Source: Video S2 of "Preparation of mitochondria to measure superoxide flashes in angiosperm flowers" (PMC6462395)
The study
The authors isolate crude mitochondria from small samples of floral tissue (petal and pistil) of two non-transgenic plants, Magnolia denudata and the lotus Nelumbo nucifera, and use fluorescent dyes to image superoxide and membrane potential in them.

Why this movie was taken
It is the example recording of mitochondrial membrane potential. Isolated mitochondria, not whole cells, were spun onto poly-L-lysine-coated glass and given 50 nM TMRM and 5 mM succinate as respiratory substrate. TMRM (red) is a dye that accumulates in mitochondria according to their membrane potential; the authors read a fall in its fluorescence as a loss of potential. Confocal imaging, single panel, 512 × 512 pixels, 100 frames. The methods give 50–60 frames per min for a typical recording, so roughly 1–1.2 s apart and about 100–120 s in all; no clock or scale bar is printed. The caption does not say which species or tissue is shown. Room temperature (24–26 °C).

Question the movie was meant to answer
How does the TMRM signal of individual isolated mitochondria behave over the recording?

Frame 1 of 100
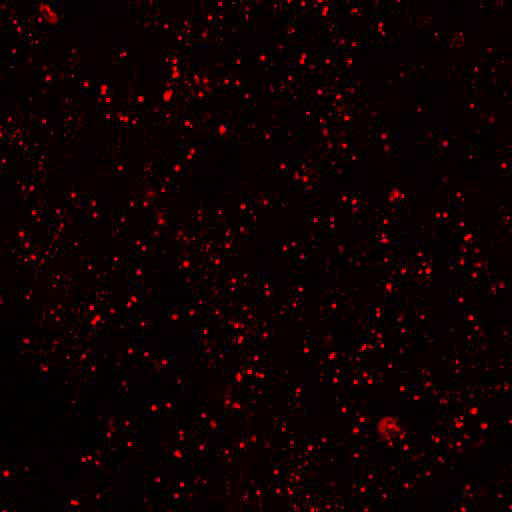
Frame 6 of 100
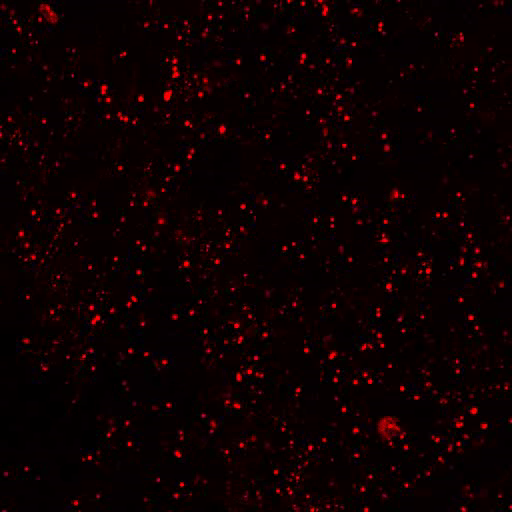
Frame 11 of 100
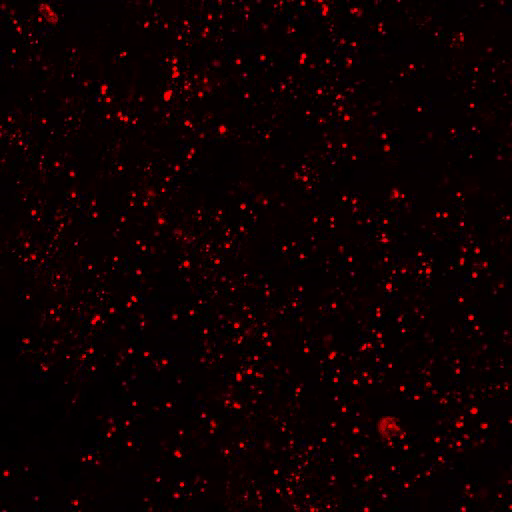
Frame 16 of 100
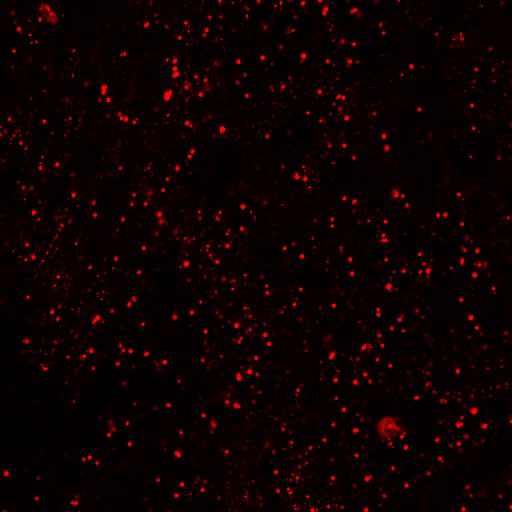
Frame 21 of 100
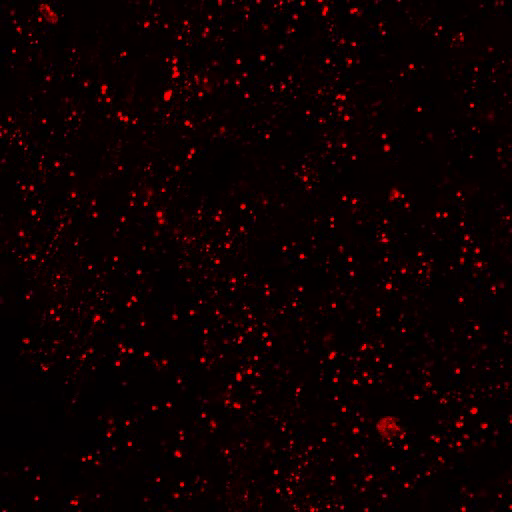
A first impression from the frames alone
Mitochondria outside the cell cycle reversibly, losing TMRM fast and regaining it more slowly, without synchrony. Seen: many puncta lose TMRM in about two or three frames, stay low for a variable time, and return at the same position in about five frames while neighbours stay stained. The frame-by-frame tracing in my notes put about half of roughly 400 organelles through a full cycle. Known: transient depolarisations of single mitochondria are reported in plant cells and in isolated heart mitochondria. Inference: crude flower mitochondria carry the whole pulsing mechanism themselves, with a leak that opens abruptly and succinate-driven pumping that recharges. The background presents the movie only as an example of membrane potential, so turnover this widespread deserves quantifying. Slow dye equilibration may set part of the asymmetry.

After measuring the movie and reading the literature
Isolated flower mitochondria blink their voltage dye on and off
In one recording, 188 of 536 mitochondria taken out of flower cells lost and regained a voltage-sensing dye, usually losing it faster than they regained it and without visible coordination, an effect the source paper already plots and which isolated pig heart mitochondria also show.

The tests that would settle cause do not exist here: no TMRM movie with uncoupler, inhibitor, second dye or beads. What follows is one recording.

Mitochondria outside the cell do blink in it. Of 536 puncta, 188 completed a loss and return of TMRM (162-229 across thresholds) and 296 went low at least once; 240 never did. So 'about half' is high for full cycles. Dye returns to the same place and near its earlier brightness.

Common artefacts do not explain it. Drift is at most 0.15 px. In 219 isolated falls total light drops to 21% and the surrounding ring rarely brightens, unlike a mild defocus. Compression bunches apparent recoveries at keyframes, but keyframes alone show 134 cyclers. The same tracing finds 0 of 460 cycling in the drift-corrected MitoSOX movie and recovers 53 of 55 planted blinks. That movie controls tracing and codec, not voltage.

The asymmetry holds: median two frames down, four up. Among bright isolated puncta, 50 of 149 clean falls and 1 of 218 rises take one frame; yet 39 falls take more than three, so not all are abrupt. Its meaning is weaker. A simple permeation estimate makes dye entry much slower than exit, so slow pumping is not shown. That estimate also predicts faster falls than most seen, so it is incomplete.

Falls show no coordination: counts are near Poisson and neighbours do not co-fall more than shuffled times predict, although close pairs are few. Falls interrupt partial recoveries about as often as full ones, and intervals are no more regular than shuffled ones. Random opening of a leak fits, but is inference. Which puncta are active clusters marginally in space. Light-induced opening remains possible; the steady event number is only mild evidence against it.

This is already known. The source paper reports transient depolarisation of single isolated mitochondria, cites this video, counts events by tissue and plots abrupt loss, plateau, slower recovery and repeats in Figure 5. Its FCCP experiment used MitoSOX, not TMRM. Isolated pig heart mitochondria show rapid, repeated, unsynchronised cycles at 0.32-1.02 per minute, independent of dye dose and light, against about 0.5 here. The Arabidopsis pulsing paper could not be opened.

What remains is a population fraction, a synchrony test and a caution about reading recharge rate from TMRM. Interest is low.

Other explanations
(1) Light- or dye-driven pore opening, 20-25% as contributor. For: repeated 543 nm scanning with TMRM. Against: falls 226 first half, 248 second; low fraction 15-19% without a clear trend; independence of light and dye in heart mitochondria. No power series here; not excluded.
(2) Focus change, bobbing or detachment, about 5%. Against: ring brightens in 3% of 219 falls; position kept. A large axial excursion in a confocal section would also dim the whole spot, so not fully excluded.
(3) Compression artefact, <2% for blinking, but timing is affected: keyframes every 12 frames; 68 rises at keyframe phase versus 18-37 at others. Keyframes alone give 134/536 cyclers.
(4) Neighbour triggering, <10%: no excess co-falls, though only 18 pairs lie within 6 px.
(5) Charging to a threshold or pacemaker: no support. Half-or-more drops while rising: 41/824 at level 0.3-0.5, 36/1097, 36/1483, 37/1093 at 0.9-1.15; interval CV 0.26 within the shuffled 0.23-0.37, only 41 puncta.

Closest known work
PMC6462395 (opened, source): same movie and phenomenon. PMC8278022 (opened), nearest outside: isolated porcine heart mitochondria with TMRE, rapid repeated depolarisation and repolarisation, 'not synchronized among mitochondria', 0.32-1.02/min; differs in species and malate, and has pharmacology. PMC5503511 (passages opened): isolated mouse heart mitochondria with succinate, random cpYFP mitoflashes; no TMRM transients in what I read. PMC3336130 (Arabidopsis pulsing) could not be opened; title only, seen in a check. PMC3981180, PMC5331265, PMC3228761: abstracts in search results only. Left as new: a per-mitochondrion fraction, fall/rise times and a synchrony test in a plant preparation.

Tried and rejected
MitoSOX tracing without drift correction gave 272 of 472 puncta 'low', caused by about 3 px drift; corrected, 3 of 460 go low, none cycles. Six MitoSOX puncta still rise by >0.5 in three frames, so that field is not static; flashes or residual drift. Neighbour triggering: none found. Pacemaker: not beyond shuffle. Threshold trigger: not supported. Active puncta cluster marginally (r 0.126 against null limit 0.117), which speaks weakly against full spatial independence of who is active. Brighter puncta cycle more (10% to 56%, dimmest to brightest fifth), perhaps detection range, so 35% depends on the brightness cut. Count of -20% events (1359) includes noise and codec steps and was not used. Tissue identity not established.

